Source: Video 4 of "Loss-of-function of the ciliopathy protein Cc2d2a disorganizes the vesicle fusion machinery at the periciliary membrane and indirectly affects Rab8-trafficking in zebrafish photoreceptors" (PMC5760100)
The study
The authors use zebrafish photoreceptors to examine how vesicles carrying opsin travel towards the outer segment, a modified cilium. They ask whether the small GTPase Rab8 takes part, and what the transition zone protein Cc2d2a does, comparing wild-type and cc2d2a mutant fish, rods and cones, and two Rab8 paralogs.

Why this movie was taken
It is the wild-type rod recording for the Rab8a paralog. A live, anaesthetised 5-day-old larva expresses mCherry-tagged Rab8a under the rhodopsin promoter, so the signal, shown here in greyscale, reports tagged Rab8a in rods. One panel, a single focal plane, spinning disk microscope with 60x objective. Labels at the start mark OS (outer segments, top), IS (inner segments, middle) and S (synapse, bottom). Frames were taken 1 s apart and the movie plays at 15 frames/s. The methods give 10 min recordings, but this file has 450 frames, so the exact span is unsure. No clock or scale bar is visible in the frames supplied.

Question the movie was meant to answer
Where is tagged Rab8a in living wild-type rods, and does its signal change position over time, and if so how?

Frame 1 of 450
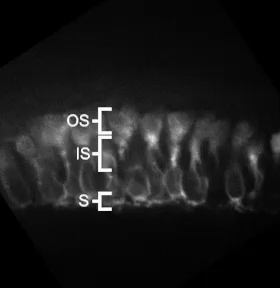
These are rods in a living larval retina, each polarised from light-sensing outer segment to synapse. A rod makes opsin in its inner segment, sorts it through the Golgi and sends it on carriers to the base of the cilium, where it passes the transition zone into the outer segment. Outer segment discs are continually renewed, so this traffic never stops. Rab8 GTPases, known from other work to cycle between a GTP-bound membrane form and a GDP-bound soluble form, are thought to help carriers dock and fuse near the cilium. The movie asks where Rab8a sits in wild-type rods and whether it moves.

At the start, tagged Rab8a is spread along the whole rod but unevenly. It is strongest in several rods around the junction of inner and outer segments and down the narrow inner segment, fills the outer-segment level more diffusely, and accumulates again at the synaptic base. Around the cell body it forms a thin rim enclosing a dark oval, probably the nucleus, which excludes it. Dark gaps between rods probably hold cones, where the rhodopsin promoter is silent. The bright patches may be carrier clusters or simply thicker cytoplasm; one frame cannot separate bound from soluble protein, or show movement.

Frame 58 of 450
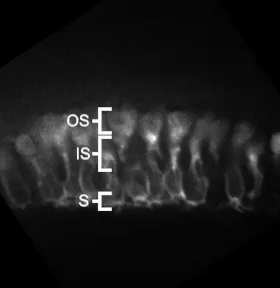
Over about a minute, the rods keep Rab8a in the same overall pattern while individual Rab8a beads run along the inner segment in both directions. In the rod beside the labels, a bead in the narrow tail moves toward the outer segment in the first seconds. At about 33 s another sets off the opposite way, covering about 0.4 of a nuclear length toward the nucleus in about 9 s. In the strongly beaded rod, a bright spot lifts off the nuclear cap at about 36 s, holds for several seconds and sinks back. In the rod with the junction patch, a bright spot at the patch's nuclear edge shifts about a quarter of a nuclear length toward the outer segment between about 40 and 50 s.

A freely diffusing protein would even out within seconds and would not form travelling beads, so much of this Rab8a is probably on membranes, on carriers or endosomes that motors pull along microtubules. The patch persists while beads move within it, so it may be clustered carriers or Golgi, perhaps in a pocket of thicker cytoplasm.

The movement goes both ways and no bead is seen entering the cilium. The synaptic pool stays put.

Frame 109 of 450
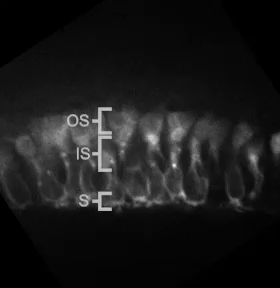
The rods now show much of their inner-segment Rab8a as discrete puncta, and some make a full round trip while the cells hold still. In the rod beside the labels, a bead in the tail slides toward the nucleus at about 61 to 69 s, then turns and brightens, and travels back toward the outer segment from about 72 to 87 s, where it splits. One bead stays in the tail. Signal from the other appears to continue to the border between inner and outer segment, where a spot is bright for about 5 s and then fades at about 100 s. That could be a carrier reaching the ciliary base and fusing or losing Rab8a, but it could equally leave focus, and no basal body is marked here.

In the rod with the junction patch, a small bead rises from the nuclear side in about 4 s and merges with the patch. In the strongly beaded rod, a compact spot just above the nucleus shows, weakens, then returns brightest at the end.

Nuclear rims and synaptic accumulations stay in place, so tissue movement cannot explain this. Reversing runs strengthen the case for membrane-bound Rab8a moved by opposing motors. A bright spot near the nucleus, far from the cilium, argues against all Rab8a simply collecting at the ciliary base.

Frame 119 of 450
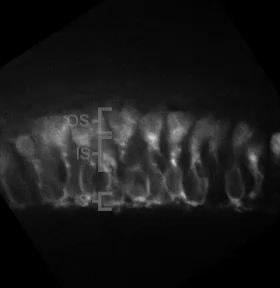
Rab8a puncta in the inner segment alternate between holding still and shifting quickly. In the strongly beaded rod, the compact spot just above the nucleus stays put for about six seconds. It then travels toward the outer segment over the last four, elongating and dimming slightly, while the nucleus beneath it stays in place. The spot is continuous from second to second, so this is a displacement rather than one spot replacing another. It covers little more than a tenth of a nuclear length. This fits a membrane carrier or endosome that paused and was then pulled along a microtubule. Dynein is thought to carry post-Golgi vesicles toward the basal body in photoreceptors (PMC4617706), so it could drive such a step, but one short shift does not establish net flow toward the cilium.

In another rod's thin process, a small spot rests on the nuclear side throughout. In the rod under the inner-segment label, a single spot gives way to an irregular cluster, probably rearranging Rab8a membranes, although the fading label exaggerates the gain. The junction patch changes shape but persists, and the synaptic pools stay put, suggesting more stable Rab8a reservoirs there.

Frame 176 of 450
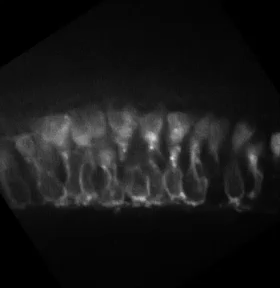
Rods are shuttling Rab8a membranes along the inner segment, and one compact spot can now be followed throughout. In the rod with the junction patch, signal on the patch's nuclear side gathers into a bright round spot within a few seconds of the start. From then on it moves back and forth: away from the patch at about 12 s, back by about 20 s, furthest toward the nucleus at about 35 s, close against the patch at about 45 s, and separate and dim again at the end. It remains traceable from second to second, dimming at its far turning points, probably as it tilts out of the focal plane. One structure reversing direction every 10 to 20 s fits a carrier or endosome pulled alternately by dynein and kinesin.

Neighbouring rods behave independently. A bead brightens and fades in the tail beside it, and another rod, now free of the label, gathers a bright Rab8a spot over its nucleus that then moves off it. In the strongly beaded rod, the spot stays a little above its former nuclear position, wandering by no more than about a sixth of a nuclear length, so its earlier shift neither continued nor fully reversed.

Synaptic pools and diffuse outer-segment signal hold, so this mobility is mainly seen in inner segments.

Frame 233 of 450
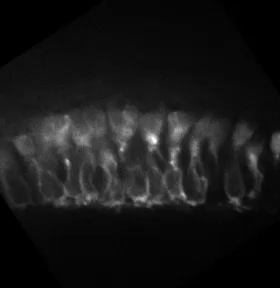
Rods continue to shuttle Rab8a membranes back and forth within the inner segment, and one spot now merges with the larger patch. In the rod with the junction patch, the shuttling Rab8a spot brightens, moves up against the patch's nuclear side, steps back toward the nucleus at about 25 to 30 s, and stands apart as a round, bright body at about 40 s. Over the next three or four seconds it moves into the patch and is no longer separate. The patch then reaches its brightest, with only faint signal below. This looks like a carrier or endosome joining a larger Rab8a compartment, though fusion cannot be told from close contact at this resolution.

Other rods are not in step. In the strongly beaded rod, the spot drifts slightly back toward the nucleus, then holds and dims. In the thin process of another rod, a spot brightens and slides about a third of a nuclear length toward the nucleus in the last 15 s or so, and a compact spot gathers in the neighbouring tail near the end. This asynchrony argues against a shared focus shift and suggests local, intermittent motor activity within each cell. Nuclear rims and synaptic pools stay in place.

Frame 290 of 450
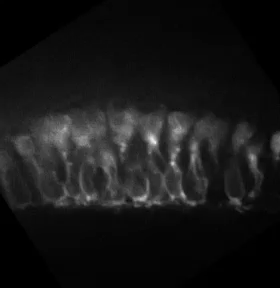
Rods keep redistributing Rab8a within their inner segments, now showing a larger compartment extend and draw back. In the rod with the junction patch, the Rab8a patch lengthens toward the nucleus and by about 30 s carries a bright lower lobe. That lobe partly separates, then blends back into a slanted patch, which ends dimmer and tapered. This supports repeated tubulation or docking at a persistent membrane compartment, with motors probably pulling from both ends. The patch dims while outer-segment and synaptic signal hold, so Rab8a may be leaving it, though local defocus could contribute.

Elsewhere, the compact Rab8a spot in a rod's thin process runs about a third of a nuclear length toward the outer segment in about 7 s and slides back. It stays bright there until about 40 s, then returns toward the outer segment, leaving a weak bead behind. In the neighbouring rod, a round spot flares for about 12 s at the border of inner and outer segment without a visible approach; it could be a carrier docking or one crossing the focal plane. In the strongly beaded rod, the spot above the nucleus stays nearly still throughout while beads above it rearrange. Stationary and mobile Rab8a membranes therefore coexist, still without resolved net flow toward the cilium.

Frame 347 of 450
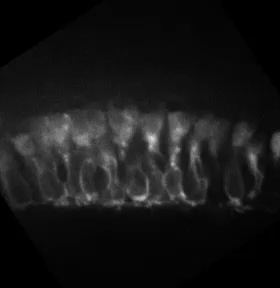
Rods are still exchanging Rab8a locally among inner-segment membranes, and one now assembles a cluster near its nucleus. In a rod with a clear nuclear rim, a small Rab8a spot gathers above the nucleus after about 25 s and fades for several seconds. It then returns as a short bright bar that holds for about 15 s before weakening at the end. The rim beneath stays in place, so this probably reflects carriers or endosomes meeting and pausing there, or Rab8a loading onto a membrane. A tubule crossing the focal plane would look similar.

In the rod with the junction patch, a faint bead leaves the patch's nuclear side in the first seconds, reaches about a quarter of a nuclear length away and comes straight back. The patch then changes from slanted to compact and lobed, ending as a broad column extending toward the nucleus. It has not drained away after its earlier dimming, which supports a lasting compartment whose Rab8a is redistributed. In the neighbouring tail, beads merge, separate and fade, while the strongly beaded rod's low spot holds its place just above the nucleus. Slightly sharper nuclear outlines suggest a small focus shift, but these changes are not synchronous. Synaptic pools persist, and no net movement toward the cilium is resolved.

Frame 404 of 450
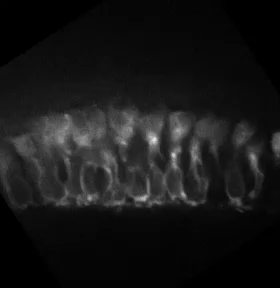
Rods now show Rab8a membranes making rapid directed runs both ways. In the strongly beaded rod, the spot that has sat just above the nucleus sets off about 3 s into this interval and travels about a third of a nuclear length toward the outer segment in about 4 s. It then stays midway along the narrow inner segment for the remaining 45 to 50 s. Each second shows it further along, so one structure moved rather than Rab8a passing between fixed beads. A long pause, a fast run and another pause fit a tethered endosome or carrier released to a motor, probably dynein if the run follows microtubules toward the basal body.

In the neighbouring tail, a bead climbs toward the outer segment, meets a bead already there and flares at about 10 to 13 s before dimming. Near the end another bead leaves in the opposite direction and runs toward the nucleus for about 8 s. The junction patch also loses its nuclear-side lobe in that direction: a small spot slides toward the nucleus at about 12 to 16 s and fades, leaving the patch compact. Neighbouring rods are not in step. Synaptic pools persist, and net ciliary transport remains unresolved, since runs toward and away from the cilium occur side by side.

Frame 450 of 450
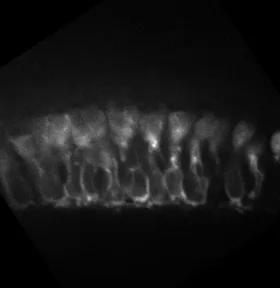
Rods end the movie still shuttling Rab8a membranes in the inner segment. In the rod with the junction patch, a faint nuclear-side lobe touches the patch and withdraws by about 18 s. From about 23 s a bead rises from the nuclear side, brightening as it covers about 0.4 of a nuclear length in 5 or 6 s, and joins the patch. The patch then forms a short chain of bright lobes before ending slanted. This fits a persistent compartment, perhaps Golgi or endosomal, that repeatedly receives and releases carriers.

In the strongly beaded rod, the mid-segment spot holds for about 20 s while the membranes above it fade. It then wanders, and over the last 12 s drifts back toward the nucleus by about a sixth of a nuclear length. In the rod with the clear nuclear rim, a small spot creeps down to the nucleus over about 20 s. The neighbouring tail gathers a compact spot. A nuclear outline sharpening between the rods suggests some focus shift, but synaptic pools remain.

Across the movie, Rab8a is therefore widespread yet dynamic, with spots on probably motor-driven runs in both directions, pausing, reversing and merging. Net delivery to the cilium is neither shown nor excluded, because the basal body and opsin cargo are not labelled.

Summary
Rods make opsin in the inner segment and send it on membrane carriers to the cilium, through the transition zone into the outer segment. Rab8 is thought to help carriers dock there. From the first frame, tagged Rab8a spans the rod: diffuse at outer-segment level, concentrated in inner segments and at the synaptic base, thin around nuclei. Within the first minute, Rab8a beads already run both ways along the inner segment. At about 1.0 to 1.6 min, one bead slides toward the nucleus and back, and part of its signal appears to reach the inner/outer segment border before fading. From about 2 to 3.7 min, a compact spot shuttles below one rod's patch at that junction, reversing every 10 to 20 s, then joins the patch. At about 5.9 min, a spot that had sat above a nucleus for minutes runs about a third of a nuclear length toward the outer segment in about 4 s and stops midway. Other beads run toward the nucleus. Synaptic pools held throughout, as did a bright inner-segment patch in one rod at the edge of the group. This fits Rab8a on membranes that opposing motors probably move both ways, alongside steadier reservoirs. Times assume 1 s per frame; the true span is uncertain.

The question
The movie answers most of this. Location is clear at the level of rod regions: frames 1 to 450 all show Rab8a along the rod, strongest in parts of the inner segment and its junction with the outer segment, and at the synapse. The signal does change position. Individual inner-segment puncta can be followed from second to second as they shuttle along the rod's axis, pausing and reversing (frames 33–54, 61–98, 121–223, 350–354, 395–403, 427–433). Nuclei and synapses stay in place and neighbouring rods are out of step, so tissue or focus movement cannot explain these runs, although some flares and fadings may be spots crossing the focal plane. The movement is both ways without clear net flow. In a companion recording with labelled basal bodies, the brightest Rab8a puncta lie mostly on the nuclear side of the basal body, so the junction patch here is probably just below it. Without labelled opsin, basal bodies or motors, delivery to the cilium, the membranes' identity and the driving force remain open.

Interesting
1. One rod keeps a bright junction patch that small Rab8a spots join and leave from its nuclear side. It could be a Golgi or recycling-endosome hub; persistence and the arrivals are certain, identity a guess. Co-imaging Golgi, Rab11 and basal-body markers would place it, and photobleaching would show whether Rab8a turns over within it.

2. The synaptic Rab8a pool barely changes while inner segments rearrange. It may be held on synaptic membranes, or simply fill terminal cytoplasm; I am confident of its position, not of its binding, since steady brightness can hide rapid exchange. Comparing photobleaching recovery of wild-type and GDP-locked Rab8a with free mCherry would separate these.

3. In the strongly beaded rod, one spot stays close above the nucleus for about 4 min, runs toward the outer segment in about 4 s, then stays midway for over a minute. It may be tethered at preferred sites and released to a motor; confidence in the run is high, in the tethering moderate to low, with one cell and one focal plane. Fast volumetric tracking with labelled microtubules, with and without dynein inhibition, would test this.

